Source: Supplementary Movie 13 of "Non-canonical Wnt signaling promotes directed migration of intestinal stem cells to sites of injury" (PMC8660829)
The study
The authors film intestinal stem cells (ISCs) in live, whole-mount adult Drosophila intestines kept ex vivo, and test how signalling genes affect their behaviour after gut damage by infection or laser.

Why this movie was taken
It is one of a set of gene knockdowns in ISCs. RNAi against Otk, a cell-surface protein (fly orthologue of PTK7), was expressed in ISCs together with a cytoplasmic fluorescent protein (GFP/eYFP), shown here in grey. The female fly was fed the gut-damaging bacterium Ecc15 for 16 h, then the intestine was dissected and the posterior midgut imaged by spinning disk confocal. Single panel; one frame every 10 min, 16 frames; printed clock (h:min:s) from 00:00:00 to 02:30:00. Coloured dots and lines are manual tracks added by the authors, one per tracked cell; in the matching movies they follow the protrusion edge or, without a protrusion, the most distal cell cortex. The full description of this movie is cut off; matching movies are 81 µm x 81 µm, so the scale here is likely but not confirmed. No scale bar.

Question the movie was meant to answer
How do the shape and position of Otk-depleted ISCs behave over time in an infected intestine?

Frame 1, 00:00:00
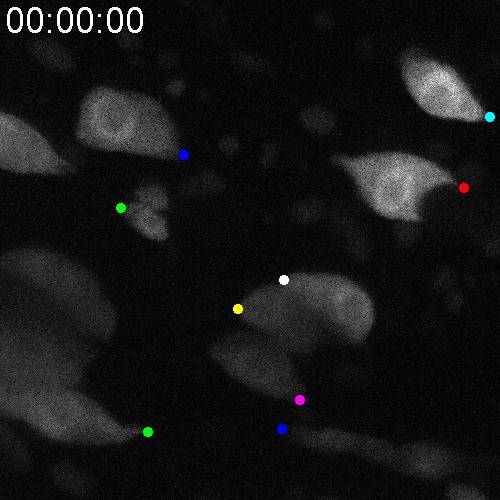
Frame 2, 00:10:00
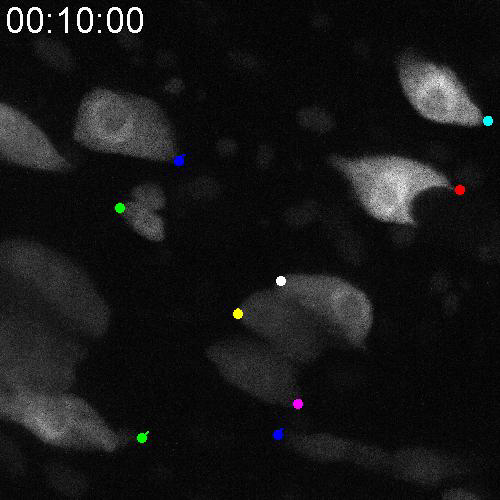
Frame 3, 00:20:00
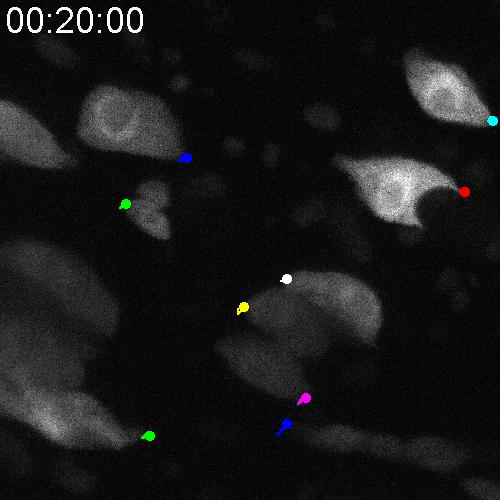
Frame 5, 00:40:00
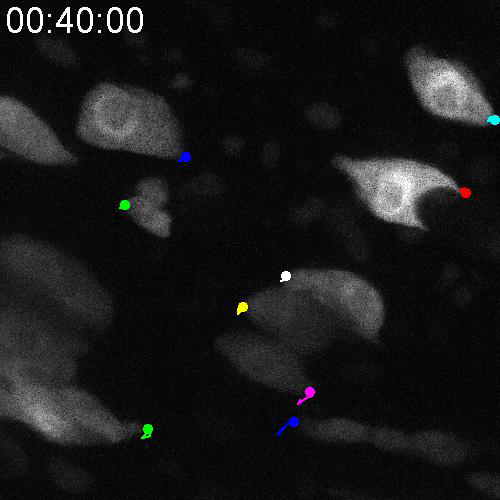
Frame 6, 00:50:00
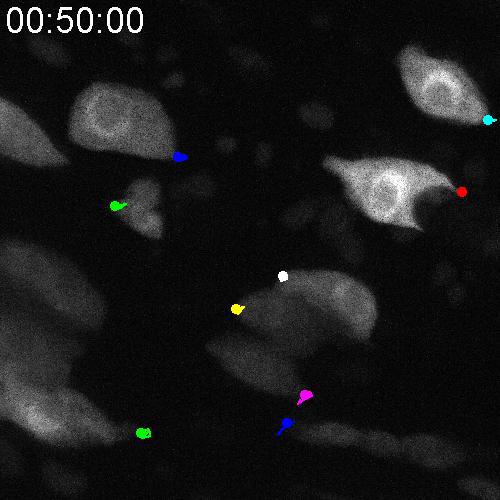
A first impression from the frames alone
Slow wrapping of an Otk-depleted ISC around an unlabelled neighbour: one horn sharpens while the mouth of the hollow narrows. Seen: at frame 1 the lower corner of the hollow is short and blunt. By frames 5 to 10 it is a drawn-out point that reaches further from the nucleus. The gap between upper and lower points falls from roughly 9 µm at frame 1 to about 8 µm by frame 16 (likely scale, my estimate from the close-ups). Part of this narrowing is already present by frames 10 to 14, before the large swing at frame 15, and the gap hardly reopens when the tissue springs back at frame 16. The notes treat the small changes one by one as focus or tissue bending. Taken together they run in one direction, unlike the reversible tissue motion. Inference: the cell may be slowly enclosing a partner cell, or the partner may be rounding up or shrinking, while long-range motility is low. A cell that keeps contact-guided wrapping after Otk loss would separate local contact behaviour from protrusive migration. Tilt could mimic part of it, since the whole change is only about 1 µm.

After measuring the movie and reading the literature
Cup-shaped stem cell: no slow wrapping shown
In the one gut stem cell examined, the opening of its cup barely narrows for over two hours and then drops in a single step while the tissue shifts, so slow wrapping is not shown, although a short early lengthening of one corner is seen and its cause is untested.

What cannot be tested comes first: there are no z-stacks, no label for whatever fills the hollow, and no measured control-infected cup. Cause, partner and dependence on Otk are therefore all untested. This concerns one cell in one movie.

The claim is that an Otk-depleted intestinal stem cell slowly closes its cup around a dark neighbour. The cup is present in 16 of 16 frames, and the authors outline it in Fig 2A. The reader's endpoints are right: the mouth is 0.7-0.9 µm narrower at the end than at the start. The course is not a steady closing. The mouth averages 9.0-9.2 µm in frames 1-5 and 8.7-9.1 in frames 10-14, a loss of one to two pixels. Two of three thresholds give p below 0.05 for frames 1-14, none once frames 1-2 are dropped. Most loss comes in one step at frame 15, and roughly half returns at frame 16.

The lower corner does sharpen, but within the first 50 minutes, moving 0.3-0.65 µm from the nucleus and then stopping. Meanwhile the cell brightens by a third and the nearest labelled nucleus recedes by about 0.9 µm by frame 6. Frame 15 coincides with a field shift and brightening. I favour settling, tilt and focus, at about 65%.

Several results go against that. The horn signal rises most in frames 4-6, after most brightening is over. Frames 2 and 6 are displaced without the mouth narrowing. At frame 15 the upper tip moves while the horn does not. Nuclear contrast barely changes. A brief real horn extension or upper-arm retraction therefore keeps about 25%; sustained wrapping gets about 5%.

In Movie 12 (Dsh RNAi), the one cup with a measurable mouth stays at 11.3-12.1 µm. A second cell deepens from bean to crescent, solidity 0.89 to 0.73, as it brightens 28%. Deepening is thus not unique to Otk loss, but that cell cannot separate focus from real shape change either. In Movie 2, infected ISCs visibly change shape far more (not measured).

The paper reports lost protrusion and migration with Otk RNAi, and the passages read do not discuss the cup. The nearest other paper, PMC5510897, already describes extended progenitor contacts after Ecc15. What is left as possibly new is a half-micrometre extension in one cell. 'Artefact' is my judgement of the slow-closing trend, not a demonstrated cause.

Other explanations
(a) Slow active wrapping of an unlabelled neighbour, ~5%: predicts continued horn growth and narrowing; the horn is flat in frames 6-14 and the mouth nearly so. For it: weak decline at two of three thresholds and the unrecovered narrowing at frame 16. (b) Occupant shrinking or rounding, ~5%: predicts falling hollow area; it does not fall in frames 5-14, but falls to 18-20 µm² in frames 15-16. (c) Brief real shape changes, ~25%: horn extension in the first 50 min and/or upper-arm retraction at frame 15. Supported by the timing mismatch and local upper-tip shift; not excluded. Brightening under a fixed visual threshold contributes, but is not sufficient, since relative thresholds still show the horn.

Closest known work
PMC8660829 (source, passages and figures opened): same cell and movie; reports lost protrusion and migration, not a cup change. Nearest other paper: PMC5510897 (passages opened): extended progenitor-progenitor contacts after Ecc15; differs in mostly anterior midgut, no Otk knockdown, and a labelled partner. PMC9977296 (passages opened): ISC-progenitor junction strength after Btk toxins. PMC11722240 (passages opened): says contact area increases in injury; images Notch, not wrapping. Left as new: at most a ~0.5 µm early horn extension in one cell, untested. Four title/abstract searches gave no progressive wrapping case.

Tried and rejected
First segmentation failed from misplaced boxes; a check's boxes were misplaced too, replaced by a check. Whole-box phase correlation gave unreliable y shifts, replaced by template matching. Automatic depth and horn-length values jumped with the scan position, discarded. The faint blob by the upper tip matched poorly (cc 0.46-0.83 off the reference frame), not used. The Movie 12 boat cell is saturated, so only its marker-to-marker mouth is used; its frame 12 solidity outlier was ignored.

